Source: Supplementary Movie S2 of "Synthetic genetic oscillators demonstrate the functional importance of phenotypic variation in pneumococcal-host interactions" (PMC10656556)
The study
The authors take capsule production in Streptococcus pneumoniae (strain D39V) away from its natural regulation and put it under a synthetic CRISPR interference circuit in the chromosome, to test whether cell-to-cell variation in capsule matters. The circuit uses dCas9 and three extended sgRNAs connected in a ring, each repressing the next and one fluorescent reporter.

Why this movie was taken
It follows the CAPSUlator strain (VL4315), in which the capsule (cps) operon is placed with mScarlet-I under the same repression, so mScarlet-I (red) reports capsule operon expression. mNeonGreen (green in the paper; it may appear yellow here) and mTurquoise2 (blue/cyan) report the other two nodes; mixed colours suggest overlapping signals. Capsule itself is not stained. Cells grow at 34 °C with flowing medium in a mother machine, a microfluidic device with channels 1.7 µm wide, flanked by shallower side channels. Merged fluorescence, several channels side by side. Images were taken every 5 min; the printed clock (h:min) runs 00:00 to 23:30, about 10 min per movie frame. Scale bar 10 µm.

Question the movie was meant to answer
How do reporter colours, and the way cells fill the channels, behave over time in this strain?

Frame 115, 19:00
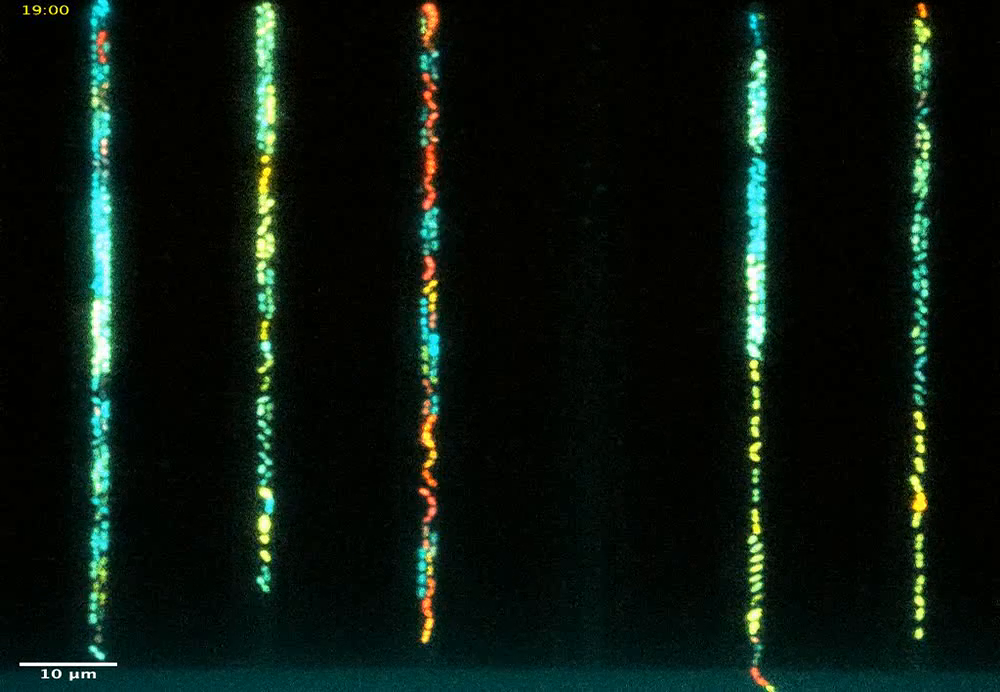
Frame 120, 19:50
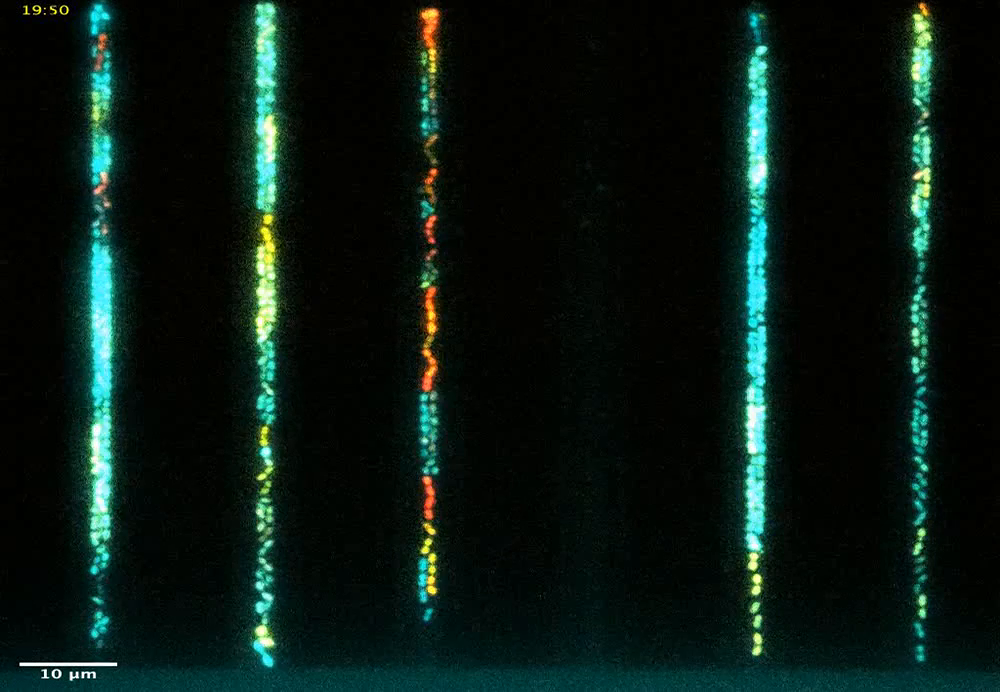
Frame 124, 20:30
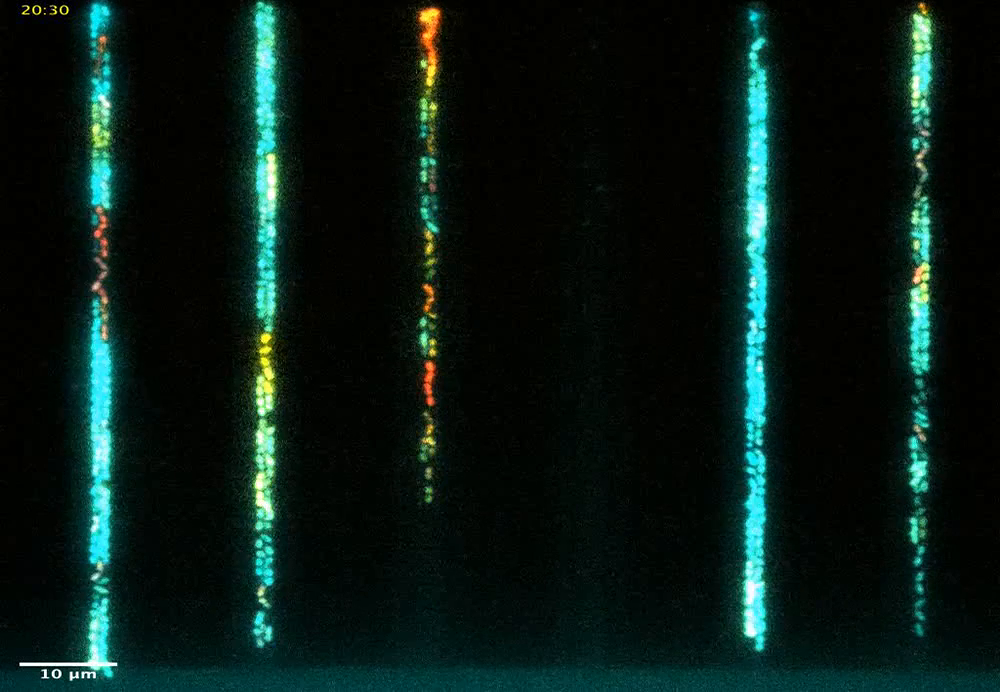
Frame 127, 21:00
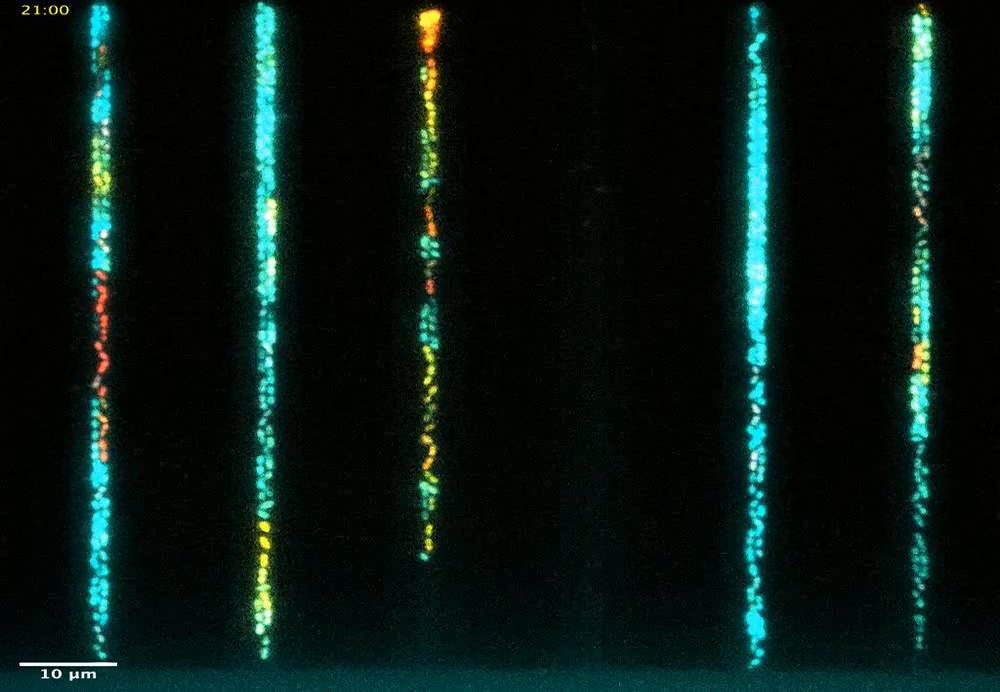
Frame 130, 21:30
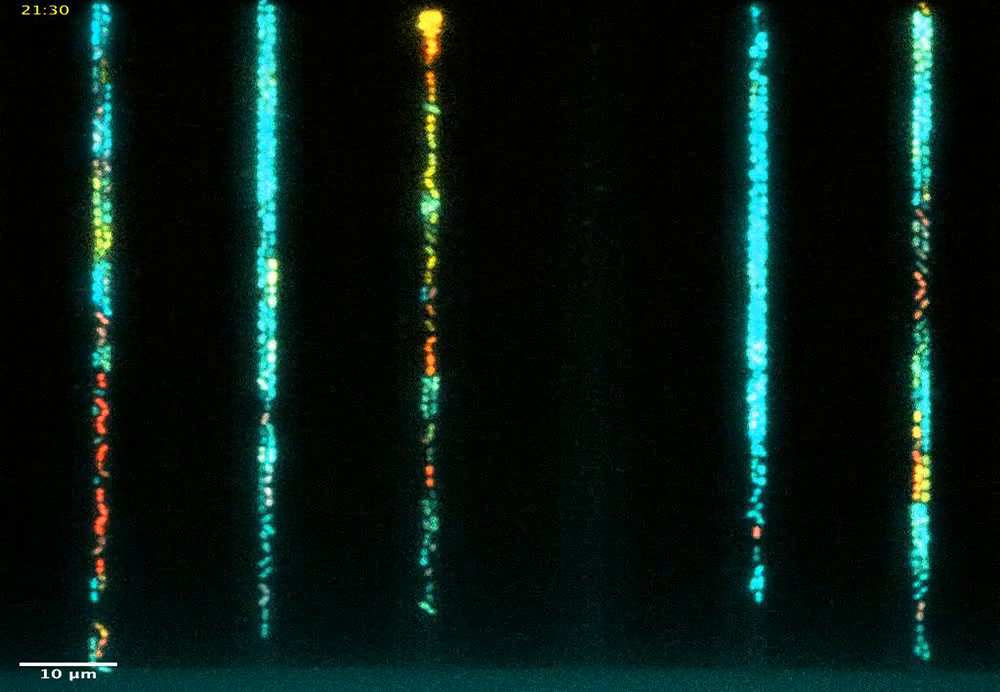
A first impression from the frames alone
A swollen, very bright bulb grows at the closed end and still moves from mScarlet-I to mNeonGreen. Seen: from about 18:40 the deepest mScarlet-I-rich cells look broader and brighter than the file. By 21:00 they gain mNeonGreen, and from 22:00 they form an intense mNeonGreen-rich bulb that stays at the closed end to 23:30. Glare may exaggerate its width. Inference: one or a few cells probably stopped dividing or separating but kept making protein, so reporter accumulates without dilution. The reporter switch suggests the ring can advance in cells that hardly divide, unlike the retained mScarlet-I cell of the short lineage. The notes record the phase change but not the swelling.

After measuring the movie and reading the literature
Bright bulb: several broad cells, blurred by saturation
One glowing bulb deep in one channel is a cluster of at least two or three somewhat broad pneumococci switching from red to green reporter, made to look like one giant body by display saturation, and the movie cannot tell whether its deepest cells stopped dividing.

Division in the deepest cells, the test the claim most needs, cannot be run: the red display clips from the outset, green later, and the movie has no phase contrast or membrane stain.

The first reader saw one swollen, very bright bulb deep in channel 3 and inferred cells that stopped dividing, gathered undiluted reporter, and still let the synthetic ring advance. It is one bulb in five occupied channels. None of the other four closed ends, and none of four in Movie S1, shows the same in sampled frames.

The colour change is real. Unclipped glow beside the channel rises several-fold and shifts from red-rich towards the hue of ordinary mNeonGreen-bright cells in channel 4, with blue beginning to follow. This is the order the paper reports.

The swelling is partly real. Before clipping, the bulb consists of at least two or three spots. Their narrowest width is 8.5 px (20 measurements of a few cells), against 5.7-6.0 px for red-rich cells in three channels (n=593, at most 1% as wide). However, touching cells in crowded channels also give large widths, so broad and touching cannot be separated. Later width, mostly 25-27 px, is matched in only 6 of 710 other channel-frames at a 24 px cut-off, but exceeds the physical channel, so glare adds to it.

Arrest is undecided. The column below expands: a gap moves from y=52 to 148 in 160 min, and tracking without an assumed direction gives 53 to 140 while static controls do not move outward. My original tracker was partly unreliable: it failed with small steps and drifted falsely in one of three static controls. This growth belongs to the column, not necessarily to the bulb. The bulb's centre hardly moves and its resolvable spots do not increase over frames 113-126, which favours little division. Against arrest, its outline lengthens in frames 134-138 without widening much, its top edge advances, and a spot emerges at frame 137; some lengthening may be merging neighbours.

E. coli deep in long dead-end channels slow and broaden under mechanical stress (PMC5938360), the nearest known case; dark space above this cluster argues against tight compression. Repressilator 2.0 phase follows divisions (PMC6789134). The source paper reports colour order, cell-cycle-independent oscillation and row packing, discards non-growing cells from analysis, and does not mention this bulb in what I read.

Conclusion: most likely (60%) a slowly expanding cluster of broad, touching cells fused by saturation; 30% that its deepest cells truly hardly divide. Raw channels with phase contrast would decide.

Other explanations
Topmost 1-3 cells divide little or not at all, broaden and accumulate reporter, while the column below grows (about 30%): for, static centre, no rise in spot count over 14 frames, 8.5 px spots, per-row glow up about 7- to 12-fold; against, top edge advances with a spot emerging, outline lengthens, per-row glow only reaches that of channel 4's yellow double row (R/G 9.9/19.9 against 16.6/22.0). 
Compression broadening in a long dead-end channel, as in E. coli (about 6%; may also cause either of the above): channels are 100 um; but dark space above the cluster in frames 118-135 argues against tight compression. 
Saturation or pile-up only, no biological change (about 4%): clipping is certain, but the unclipped glow also rises and changes hue. 
Stage drift or splice: not supported by other channels.

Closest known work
Nearest: PMC5938360 (opened, passages): E. coli in long dead-end channels slow, broaden and can stop elongating through mechanical stress, with some mass growth continuing. Same: broad, slow-looking cells deep in a dead-end channel. Differs: coccus, shallow side channels, a reporter ring, and dark space above the cluster. 
PMC10656556 (source, opened): same colour order and packing; no bulb. 
PMC6789134 (opened, passages): repressilator 2.0 phase progresses with divisions, about 15 generations per period; bears on ring progress without division, which this movie does not settle. 
PMC7265303 (opened, passages): E. coli CRISPRlator with inherited phase; no bulb found in passages read. 
Left as new: one broad cluster, n=1, changing reporter, with division status unknown.

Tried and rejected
My first conclusion (cells of ordinary size, bulb clearly still multiplying) was withdrawn: spot width came out against the first part, and static centre and flat spot count weaken the second. Counting cells after frame 126: contrast-stretched green shows no reliable borders. Bulb area doubling of 63 min: inflated by bloom and threshold. 'Flow slowed': dropped; flow at y 35-85 in this channel is 7.5, 3.0, 7.0, 6.0, 4.0 px per 10 min over successive periods, not a steady decline, and is 2-4 in neighbours at the end. Tracking the upper stem: correlation fell to -0.37, unusable. Flow-channel edge for drift: too noisy.

